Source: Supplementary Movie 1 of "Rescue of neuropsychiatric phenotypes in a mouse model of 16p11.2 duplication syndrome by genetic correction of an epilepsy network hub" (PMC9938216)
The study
The authors use a mouse model of the human 16p11.2 duplication (16p11.2 dup/+), a copy number variant linked to autism, schizophrenia, intellectual disability and epilepsy, and examine its effects on cortical membrane proteins, circuit activity and behaviour.

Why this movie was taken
It is part of the comparison of neuronal activity in acute brain slices. Slices 400 µm thick from pups at postnatal day 12-16 were loaded with the calcium dye Cal520 (brighter when calcium rises) and filmed by two-photon microscopy in layer 2/3 of the primary somatosensory cortex. Left: wild type (+/+). Right: 16p11.2 dup/+ (dup/+). Top: greyscale fluorescence, presumably Cal520. Bottom: the same fields in colour on black, probably fluorescence change scaled by z-score as in the paper's figure. The slice experiments used bicuculline, a GABA-A receptor blocker, to stimulate activity; the movie legend does not mention it. Acquisition was 4.8 frames per second; the printed clock runs from 0.00 to 199.92 s. Scale bar: length not stated for the movie.

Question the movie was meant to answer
How does the calcium activity of cortical neurons, individually and across the field, compare between the two genotypes over time?

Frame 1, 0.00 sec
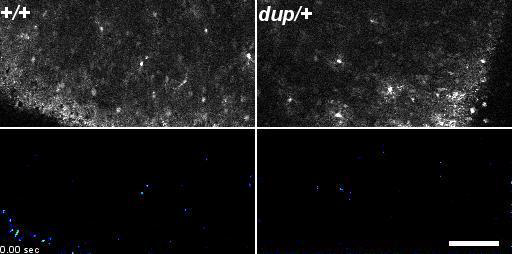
Layer 2/3 of the somatosensory cortex is a recurrent network in which excitatory pyramidal neurons drive one another through glutamate synapses while GABAergic interneurons restrain the spread of firing. When a neuron fires, voltage-gated channels admit calcium, which Cal520 reports as a brightening that outlasts the spikes, so at 4.8 frames per second the dye shows bursts better than single spikes. At postnatal day 12-16 this circuit is still maturing, and in other work young cortex readily produces synchronous events. If bicuculline is present here, as in the paper's slice experiments, blocking GABA-A receptors would remove fast inhibition and let recurrent excitation recruit many cells together. The comparison asks whether an extra 16p11.2 copy changes how often, how strongly or how jointly neurons fire.

Both networks are between any large events now: the activity maps hold only scattered specks, with no population-wide rise. In the wild type these cluster along the slice edge, probably the pial surface, where noise or damaged cells could contribute. The few bright cells in the raw fluorescence, some haloed in dup/+, may be heavily loaded, calcium-overloaded or glial (astrocytes also take up such dyes), so resting brightness does not measure firing. One frame cannot separate the genotypes.

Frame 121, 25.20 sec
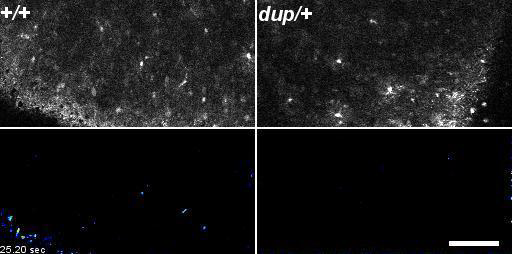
The wild-type network fires a first population burst at 18.06 s and is quiet again by 25.20 s, while dup/+ shows none. Wild-type neurons are silent at 17.64 s; 0.42 s later about half of the responsive cell bodies brighten clearly in the raw fluorescence, and diffuse signal rises across the whole width of the tissue. Such rapid joint recruitment fits recurrent glutamatergic excitation, freed from fast inhibition if bicuculline is present. Responses are strongest on the side away from the slice edge, where connections, loading or cell health may be better. Most cells fall below threshold within 2 s, leaving a few at 20-21 s. Synaptic depression and potassium currents probably ended the burst.

A bright cell and an elongated process also cross threshold at 21 and 25.20 s. Neither shows a clear rise with the burst in the raw fluorescence, so noise or a slight tissue shift is likelier than firing; the restless slice edge favours the same caution. In dup/+, most specks change place between samples, and those along the outer margin lie beyond the tissue, so they cannot be neuronal.

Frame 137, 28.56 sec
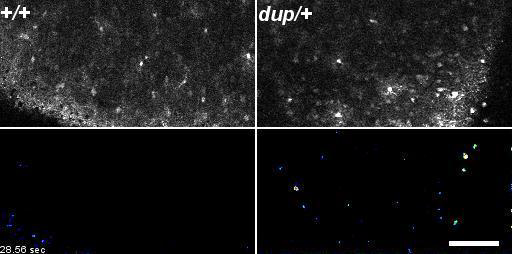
The dup/+ network fires its first visible population burst. Its cells are quiet at 25.20 s, yet at 25.62 s almost 90% of the responsive cell bodies are clearly bright and their median fluorescence has about doubled, in the raw fluorescence as well as the activity map. Such rapid, joint recruitment points to neurons exciting one another, probably through recurrent glutamate synapses freed from GABA-A inhibition if bicuculline is present. The whole field is lit within one sample, so neither an origin nor a wave can be resolved.

The calcium rise then fades over about 2.5 s, leaving only a few cells active at 28.56 s. This tail probably reflects calcium clearance and dye unbinding more than continued firing; synaptic depression and potassium currents probably ended the burst. The brightest resting cells change little, fitting glia or overloaded cells, though display saturation could hide a rise.

The wild-type network, which burst at 18.06 s, stays quiet. Its burst was patchier and weaker, but one burst in each slice cannot establish a genotype difference.

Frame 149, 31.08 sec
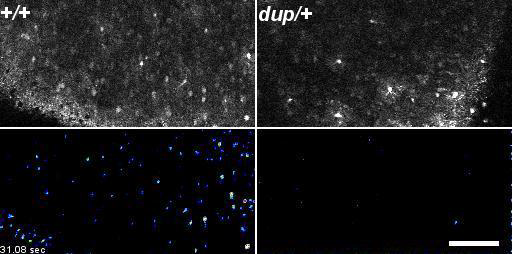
The wild-type network begins its second population burst, 13 s after its first. It is quiet at 30.66 s, yet 0.42 s later many scattered cells cross the activity threshold together and several cell bodies brighten in place in the raw fluorescence, so tissue shift is an unlikely cause. The abrupt recruitment again fits recurrent excitation reaching the point where neurons ignite one another, a capacity both genotypes share. Thirteen seconds are evidently enough for this circuit to recover.

Active cells are again densest and strongest on the side of the field away from the slice edge, as at 18.06 s, although diffuse signal rises in the same sample right across the tissue. A stable gradient in connectivity, cell health or dye loading would explain this; the sample shows no direction of spread.

In dup/+, the last lingering calcium signals decline without a second burst, though one cell near the slice margin stays active, perhaps through slower calcium clearance or further firing. The slices are separate, so their relative timing carries no meaning.

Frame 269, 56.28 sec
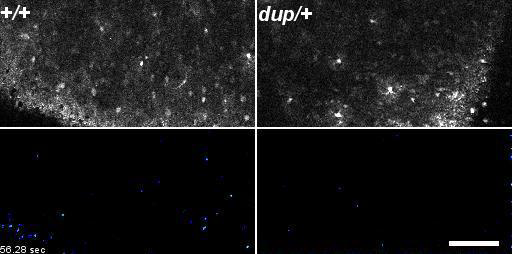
The wild-type network clears its second burst, rests, and fires a third at 54.18 s, so it alternates brief collective firing with much longer quiet periods. Most cells recruited at 31.08 s are below threshold within 2-3 s, and the field inside the slice edge then stays silent. It is still silent at 53.76 s, but 0.42 s later many cells signal together, again strongest away from the slice edge; several somata brighten in the raw fluorescence, confirming real firing. The few cells still signalling at 56.28 s are mainly the decaying tail of this burst. The interval is about 23 s, after one of 13 s, so recovery alone probably does not set the timing. Synaptic depression and slow potassium currents probably end such bursts, but the dye does not show them.

The edge specks flicker throughout, including the silences, favouring a source other than network firing.

In dup/+, the lingering marginal cell dims slowly and no second burst follows: its cells stay quiet for the whole interval.

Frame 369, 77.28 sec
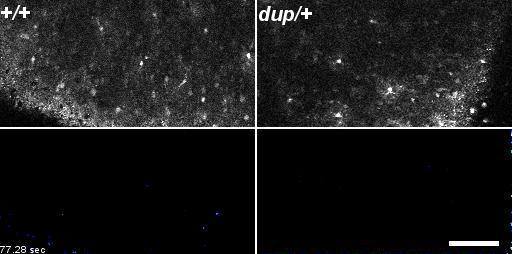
The wild-type network fires a fourth burst at 74.34 s, while dup/+ stays silent throughout. The wild-type tail seen at 56.28 s is almost gone by 59.64 s and the field then rests. At 73.92 s its neurons are still silent; 0.42 s later dozens brighten together, again strongest away from the slice edge, with a matching rise in the raw fluorescence. Only a couple of cells still signal at 77.28 s. The interval of about 20 s follows ones of 13 and 23 s, so recovery takes no more than about 13 s and the rest of each wait probably depends on a chance coincidence of firing.

A few signals at bright resting cells at 66.78 s come with no general rise among the responsive somata and alongside a restless slice edge, which favours slight tissue movement over a build-up of firing.

Dup/+ has now been quiet for nearly 52 s, far longer than its visible calcium decay. Its isolated specks rarely recur at the same place, so they are probably noise. Its circuit may need longer to recover, or receive a sufficient trigger less often.

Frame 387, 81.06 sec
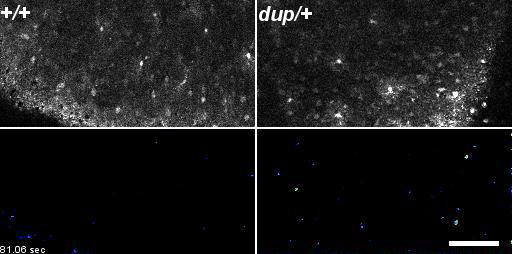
The dup/+ network fires its second visible population burst, about 52 s after the first. It is almost silent at 77.28 s, yet by 77.70 s neuron-sized cell bodies across the tissue brighten together in both the raw fluorescence and the activity map. With no visible build-up, this fits an all-or-none ignition of recurrent excitation, although subthreshold depolarisation would be invisible to the dye. Its origin and direction remain unresolved, because the field is already recruited when first caught.

The signal is fading by 78.54 s, sparse by 79.80 s and confined to a few cells by 81.06 s, repeating the first burst's time course and size. One cell near the slice margin is still brighter than before the burst, so it probably clears calcium slowly or keeps firing.

The wild-type network stays quiet after its burst at 74.34 s. The count is now four wild-type bursts against two in dup/+, but nearly every responsive dup/+ neuron joins each burst strongly, whereas fewer than half of the wild-type ones rise clearly. One slice each cannot tie either difference to genotype.

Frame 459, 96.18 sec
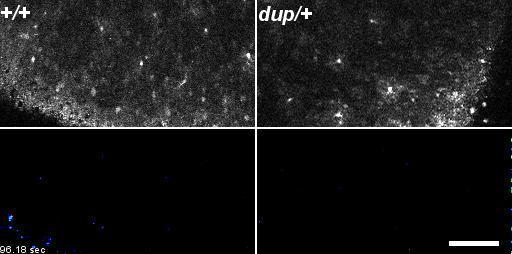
The dup/+ network finishes its second burst and returns to quiet, again without an echo. The few cells still signalling at 81.06 s are almost all below threshold by 83.58 s. The slow cell near the slice margin is only faint in the activity map by then, but in the raw fluorescence it needs some 10-15 s from onset to come back near its resting level. It does recover, which argues against lasting overload; slower extrusion, stronger buffering or a few extra spikes could explain the delay.

The wild-type network also stays quiet, about 22 s after its fourth burst, within the range of its earlier pauses. Signals along the slice edge strengthen at 91.14 and 96.18 s but nearly vanish at 88.62 s, together with specks at some bright resting cells. With no matching recruitment in the raw fluorescence, slight tissue movement remains likelier than neuronal activity spreading from the edge.

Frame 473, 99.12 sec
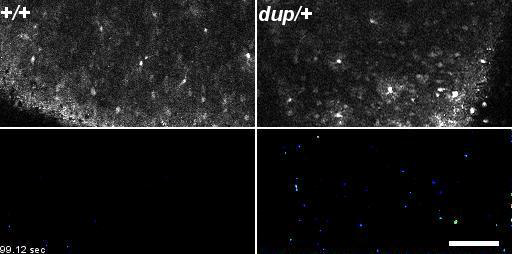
The dup/+ network fires its third visible population burst, only about 19 s after the second. It is silent at 96.18 s, yet by 96.60 s neuron-sized cells across the tissue are strongly active in both the raw fluorescence and the activity map. Recruitment therefore takes no more than about 0.4 s, fitting regenerative recurrent excitation; its origin is still unresolved.

Nearly as many cells respond as after the 52 s wait, so 19 s is enough for the circuit to recover almost fully. Intervals of about 52 and then 19 s suggest that recovery alone does not set the timing; chance firing probably helps trigger each burst.

Most cells fall below threshold by 98.28 s, though several near the slice margin remain above their resting fluorescence at 99.12 s. The same marginal cell lingers again, favouring a cell-specific calcium-handling or firing difference.

The wild-type network stays quiet, about 25 s after its fourth burst. The count of four wild-type bursts to three gives no sign of more frequent dup/+ bursting; the clearer contrast is that dup/+ bursts recruit more cells, more strongly.

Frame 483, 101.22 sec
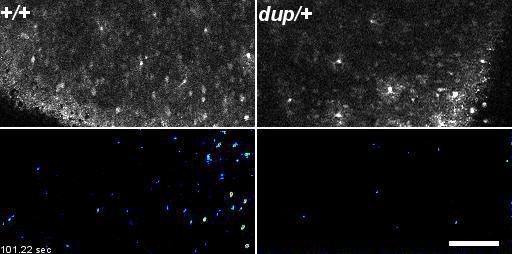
The wild-type network fires its fifth population burst, about 26 s after its fourth. Its neurons are silent at 100.38 s. At 100.80 s a few cells at the field border farthest from the slice edge are strongly active, and at 101.22 s many more have joined. This looks like a wave entering from that border, but the diffuse calcium signal argues otherwise: at 100.80 s it has already risen right across the tissue, in the part of the image scanned after the burst began, while the lines scanned earlier are still at rest. The image therefore caught ignition midway through one scan, and neurons on both sides joined within a fraction of a second. The cells visible first are those that usually respond most strongly. The gradient seen in each wild-type burst so far thus fits a stable difference in connectivity, cell health or loading better than a resolved direction of spread; a fast wave remains possible but is too quick for these samples.

In dup/+, the third burst subsides to a few specks, while the slow marginal cell fades but still signals. Wild-type bursts now number five against three.

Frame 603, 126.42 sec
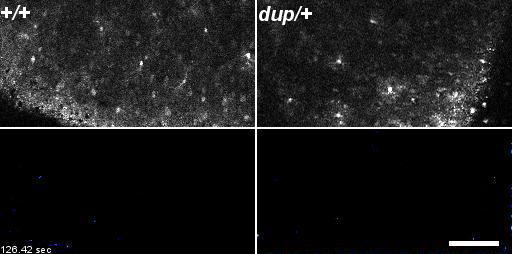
The wild-type network ends its fifth burst and falls silent, and neither circuit fires again to 126.42 s. By 103 s the wild-type neurons are almost all below threshold, including the strongest responders away from the slice edge, and the cells that had flared there in the raw fluorescence have dimmed. Calcium was therefore cleared within a few seconds, and activity did not reverberate. Synaptic depression and potassium currents probably make just-fired neurons hard to re-excite.

In dup/+, the slow marginal cell dims again in the raw fluorescence by about 109.62 s, repeating its delayed but nearly complete recovery. The network then stays quiet to 126.42 s, about 30 s after its third burst and longer than the preceding 19 s interval, which supports irregular triggering rather than a fixed rhythm. The remaining wild-type specks sit at the slice edge or bright resting cells. The edge signals have become much sparser than in the first minute although bursts continue, so they do not follow network firing.

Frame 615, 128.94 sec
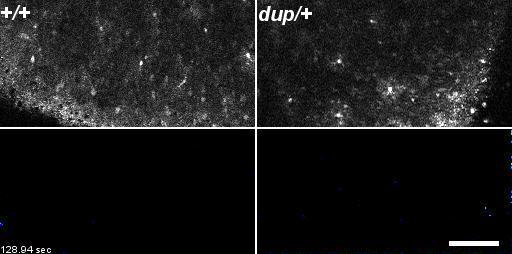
Both networks remain in the quiet state between bursts. Over these 2.5 s no group of neurons brightens together in the raw fluorescence or the activity map, and sampling every 0.42 s makes a missed population burst unlikely, since earlier ones left calcium elevated for a second or more. The wild-type circuit is now about 28 s past its fifth burst and the dup/+ circuit about 32 s past its third. Both have re-ignited sooner before, wild type after 13 s and dup/+ after 19 s, so both have probably recovered enough to burst again and simply lack a sufficient trigger, although the dye cannot show synaptic recovery or subthreshold depolarisation.

In dup/+, a few tiny signals recur at the slice margin but vanish at 128.10 s, with no matching sustained brightening of the cells there. Noise or slight movement of bright debris or cells explains them better than firing. The wild-type edge signals likewise flicker without recruiting neurons deeper in the tissue.

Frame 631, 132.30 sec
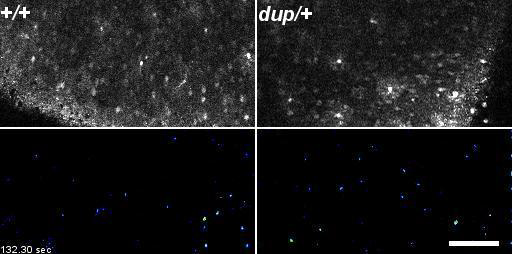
The dup/+ network fires its fourth visible population burst, and the wild type fires its sixth. Dup/+ neurons are silent at 128.94 s but active across the tissue 0.42 s later, without visible build-up, supporting the idea that they had recovered and lacked only a trigger. In the raw fluorescence the signal between cell bodies halves in about 0.8 s after dup/+ bursts, against about 1.2 s for the somata. It probably comes largely from dendrites and axons, whose high surface-to-volume ratio speeds calcium clearance. By 132.30 s only sparse dup/+ signals remain, including the slow marginal cell.

Wild-type neurons are silent at 131.04 s and burst together at 131.46 s, again most strongly away from the slice edge. Several cell bodies there brighten in the raw fluorescence, favouring real firing. Their median rise resembles that in earlier wild-type bursts, with perhaps somewhat fewer cells clearly recruited; the scattered signals at 132.30 s are already its decay. Intervals of about 33 s in dup/+ and 31 s in wild type are similar this time, although wild-type bursts total six against four.

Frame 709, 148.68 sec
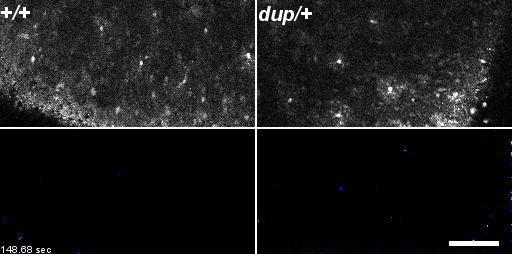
Both networks finish their bursts and return to quiet. In the wild type, the sixth burst has gone by 135.24 s except for one cell on the strongly responding side. Several cell bodies there that were bright in the raw fluorescence at 132.30 s also dim, supporting a real calcium transient that was cleared within about 4 s of onset, as after earlier bursts.

In dup/+, the slow marginal cell still signals faintly at 135.24 s, about 6 s after burst onset, and is below threshold by 137.76 s. In the raw fluorescence it takes longer still, some 10-15 s, to come back near rest. Its delayed recovery has now followed all four bursts at the same position, so it is probably a stable property of that cell.

Afterwards, the isolated dup/+ specks mostly change place between samples, suggesting noise. Neither network fires again by 148.68 s, about 19 s after the last dup/+ burst began and 17 s after the last wild-type one.

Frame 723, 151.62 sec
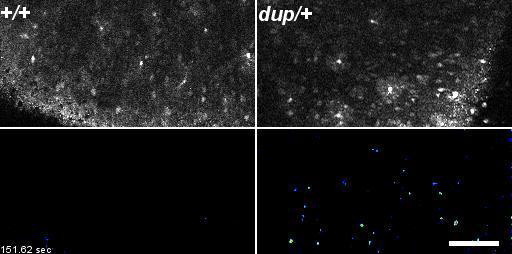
The dup/+ network fires its fifth visible population burst. Its neurons are silent at 148.68 s, yet cells across the tissue are strongly active 0.42 s later in both the raw fluorescence and the activity map, repeating the abrupt recruitment of earlier bursts. Many somata stay equally strong at 149.52 s, and some toward the slice margin gain signal, while the fine signal between them thins. This again fits faster calcium clearance in thin processes, with somatic calcium lagging behind. The response is much reduced by 150.36 s; by 151.62 s only scattered cells still signal, including the slow cell near the margin.

The burst comes about 20 s after the fourth. Two of four intervals near 19-20 s may mark a minimum recovery time in this slice, with longer gaps waiting for a trigger.

The wild-type network stays quiet, about 20 s after its sixth burst. Six visible wild-type bursts against five give no sign of more frequent dup/+ bursting; the dup/+ events instead stand out by recruiting nearly all responsive cells, in one slice each.

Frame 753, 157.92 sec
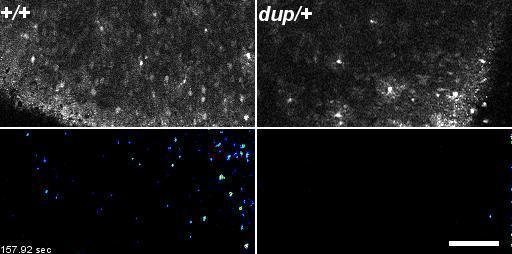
The wild-type network fires its seventh visible population burst, about 26 s after the sixth began. Its neurons are silent at 157.08 s. At 157.50 s a few cells at the border away from the slice edge signal, while diffuse calcium has already risen right across the part of the field scanned after ignition. By 157.92 s many cells are active, densest and strongest on that same side and sparser elsewhere. One soma there clearly brightens in the raw fluorescence, as in earlier bursts, supporting real firing. The far side therefore joined within the same scan, and the gradient again reflects how strongly cells respond rather than a visible direction of spread.

In dup/+, the fifth burst clears to a few cells by 152.88 s. One near the slice margin lingers until about 155.8 s, nearly 7 s after onset, and is below threshold by 157.08 s. It coincides with one of the brightest resting cells, so heavy dye loading, which itself buffers calcium, may slow its recovery.

Successive wild-type intervals have been about 13, 23, 20, 26, 31 and 26 s: irregular, with no sign of acceleration. Bursts number seven in wild type against five.

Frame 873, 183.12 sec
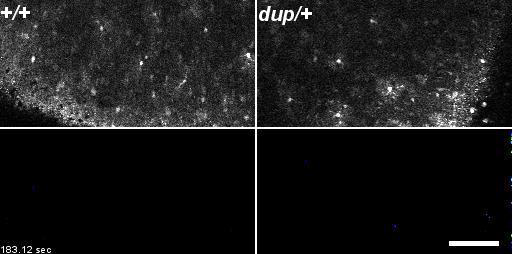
The wild-type network ends its seventh burst and both circuits settle into quiet until 183.12 s. By 162.12 s, 4.2 s after the field was caught fully active, the strongest-responding wild-type neurons are all below threshold, and the soma that had flared there has dimmed in the raw fluorescence. Its calcium was therefore cleared within a few seconds, with no sign of reverberation. Synaptic depression and potassium currents probably ended the firing, as before.

Dup/+ has now been quiet for about 34 s since its fifth burst began, well beyond its 19-20 s intervals. This fits a short recovery followed by a variable wait for a trigger. The wild type, at about 25 s, has likewise outlasted its shortest intervals of 13 and 20 s without firing.

The wild-type edge signals, frequent in the first minute, had dwindled by about 125 s and are now almost absent, although population bursts continued unchanged. They therefore do not report the network's state; movement that has settled, or noise, is likelier. Isolated dup/+ specks mostly change place, as noise would.

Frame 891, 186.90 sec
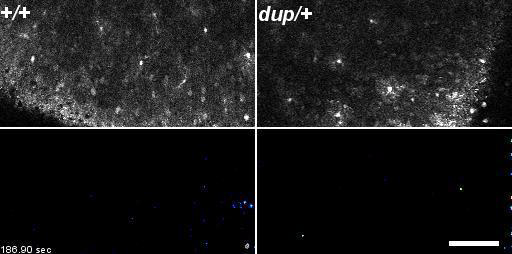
The wild-type network begins its eighth population burst, about 29 s after the seventh. Its neurons are almost all below threshold at 186.48 s. At 186.90 s a tight cluster signals at the border away from the slice edge, with weaker cells scattered further into the field, and one soma at that border brightens sharply in the raw fluorescence within 0.42 s, favouring real firing. Diffuse calcium has meanwhile risen right across the tissue, including the far side, in the lines scanned after the burst began; lines scanned earlier are still at rest. The cluster is therefore the first strong responders in a half-finished scan of an already widespread burst, as at 100.80 s, not a demonstrated leading front.

One bright resting cell begins to brighten about 2 s earlier, near 184.8 s, and remains raised as the burst begins. It lies apart from the cluster and its rise is a slow climb, so a focus change, a glial event or sustained calcium entry fits better than ignition of the burst.

Dup/+ has been silent for nearly 38 s since its last burst began; its specks change place as noise does. The visible count is now eight wild-type bursts against five.

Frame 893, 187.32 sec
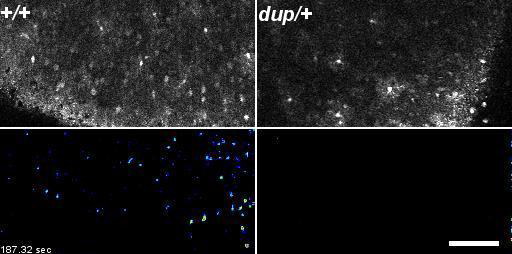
The wild-type burst is now fully visible, with many scattered neurons above threshold from one side of the field to the other. In the 0.42 s since the partly scanned image, cells near the first cluster have strengthened, and somata in the part of the tissue that had been scanned before ignition now signal; one clearly brightens in the raw fluorescence, favouring real firing. Because diffuse calcium had already risen on both sides at 186.90 s, this growth reflects completed scanning and somatic calcium still rising, rather than a front seen crossing the field.

Each recruited neuron probably excites others through recurrent glutamate synapses. In bicuculline-treated slices of juvenile mouse cingulate cortex, discharges travel along layer 2/3 at about 43-73 mm/s [PMC4773155], or half a millimetre in roughly 10 ms, so this frame rate could not follow such a front. Sparser, weaker signals toward the slice edge could mean fewer spikes per cell, poorer loading or weaker connections.

Dup/+ stays silent; its two isolated specks vanish within 0.42 s, faster than calcium decayed after its bursts, so they were probably noise.

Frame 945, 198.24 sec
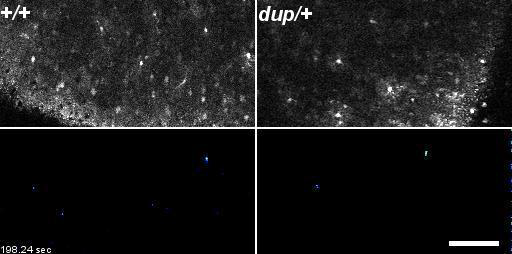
The wild-type network clears its eighth burst and fires a ninth only about 8 s later, its shortest interval. By 189.00 s all but a couple of cells are below threshold, and the field is silent at 194.88 s apart from one bright cell. At 195.30 s many cells signal together, again most strongly away from the slice edge, with diffuse signal up across the tissue. The response resembles the earlier bursts in extent and strength, so 8 s of rest left enough synaptic strength to recruit the network again. The roughly ten cells at 196.56 s are its tail, nearly gone by 198.24 s. Waits from 8 to 31 s show that wild-type timing is irregular.

That one bright wild-type resting cell has stayed about a third brighter since 185-187 s and signals throughout, so it is probably glial, calcium-loaded or shifted in focus.

In dup/+, one cell climbs slowly in the raw fluorescence from about 192 s and is steadily active in the map from 194.88 to 198.24 s, unlike earlier specks. Such a ramp fits an astrocyte or a slowly loading neuron better than a burst of spikes. It recruits no visible neighbours, and the network remains without a burst about 49 s after its fifth began.

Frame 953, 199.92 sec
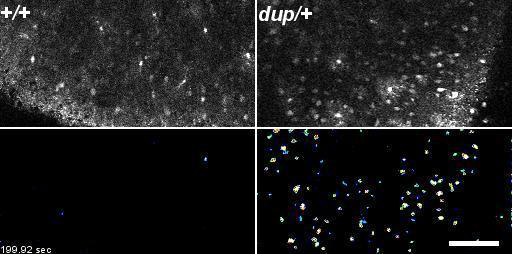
The dup/+ network fires its sixth visible population burst, about 50 s after the fifth began. Its neurons are nearly silent at 198.24 s, yet 0.42 s later somata across the tissue are strongly active in both the raw fluorescence and the activity map, again consistent with regenerative recurrent excitation. By 199.92 s somatic signals have shrunk and the fine signal between them is mostly gone, as faster calcium clearance in thin processes would predict.

The cell active since 194.88 s still signals, but more weakly than many recruited neighbours. Its slow rise over some 6 s without spread argues against a simple trigger, though a contribution cannot be excluded.

The wild-type network stays quiet; its persistently signalling bright cell recruits no neighbours. The counts end at six dup/+ bursts against nine in wild type, so dup/+ is not the more frequent burster here. Dup/+ bursts are instead larger: nearly 90% of responsive somata rise clearly each time and their median fluorescence about doubles, against some 35-45% of somata and a rise of about 0.35-0.4 in wild type. One slice each, differing in loading, background and position, cannot assign that to genotype.

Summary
Layer 2/3 neurons excite one another through recurrent glutamate synapses. Once enough fire together, excitation probably becomes self-sustaining and recruits the population, especially if bicuculline has blocked fast inhibition. Cal520 reports the resulting calcium entry, not single spikes. Synaptic depression and potassium currents probably end each burst.

Both networks stayed mostly quiet and fired brief collective bursts. Wild-type neurons burst nine times, at about 18, 31, 54, 74, 101, 131, 158, 187 and 195 s; dup/+ neurons burst six times, at about 26, 78, 97, 129, 149 and 199 s. Each burst appeared within 0.4 s without visible build-up. Wild-type cells always responded most strongly away from the slice edge. At 100.80, 157.50 and 186.90 s a burst began partway through a scan: diffuse calcium rose across the whole width at once, so the few bright border cells do not show a wave entering. Somatic calcium fell by half in about 1.2 s in both slices, although one dup/+ cell near the margin took several times longer.

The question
The movie answers partly. Both genotypes show synchronous, intermittent bursts. Dup/+ does not burst more often here: six against nine, with mean intervals of about 35 and 22 s. Its bursts are larger. Nearly 90% of responsive dup/+ somata rose clearly each time and their median fluorescence about doubled; in wild type about 35-45% did, with a median rise of about 0.35-0.4. The 96.60-97.02 and 157.92 s frames show this contrast, and both networks are quiet at 126.42 s. This suggests stronger or fuller recruitment in dup/+. One slice per genotype cannot assign that to the duplication: loading, background and position differ, noise affects which cells count, and z-scores do not measure absolute calcium.

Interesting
1. Wild-type bursts are frequent and weaker, dup/+ bursts rarer and stronger. Fuller recruitment may leave deeper depression and so longer pauses, or the two slices may just differ in trigger rate. Confidence is low. Many slices per genotype, with stimulation at set delays after a burst, would separate recovery from triggering.

2. Wild-type cells far from the slice edge respond most in every burst. Local connectivity, cell health or loading could produce this, as could a nearby ignition site. I am confident of the gradient, not of its cause. Discharges in disinhibited layer 2/3 travel at tens of millimetres per second [PMC4773155], so finding the origin needs imaging at hundreds of frames per second over a wider field.

3. One dup/+ cell near the margin clears calcium slowly after all five bursts whose decay was filmed, always at the same place, taking some 10-15 s to near rest. It may buffer more calcium, partly through heavy dye loading, extrude it slowly or keep firing. I am confident of the slow decay, though display saturation limits its measurement, and not of its cause. Patch recording with calcium imaging, then staining for cell type, would distinguish these.

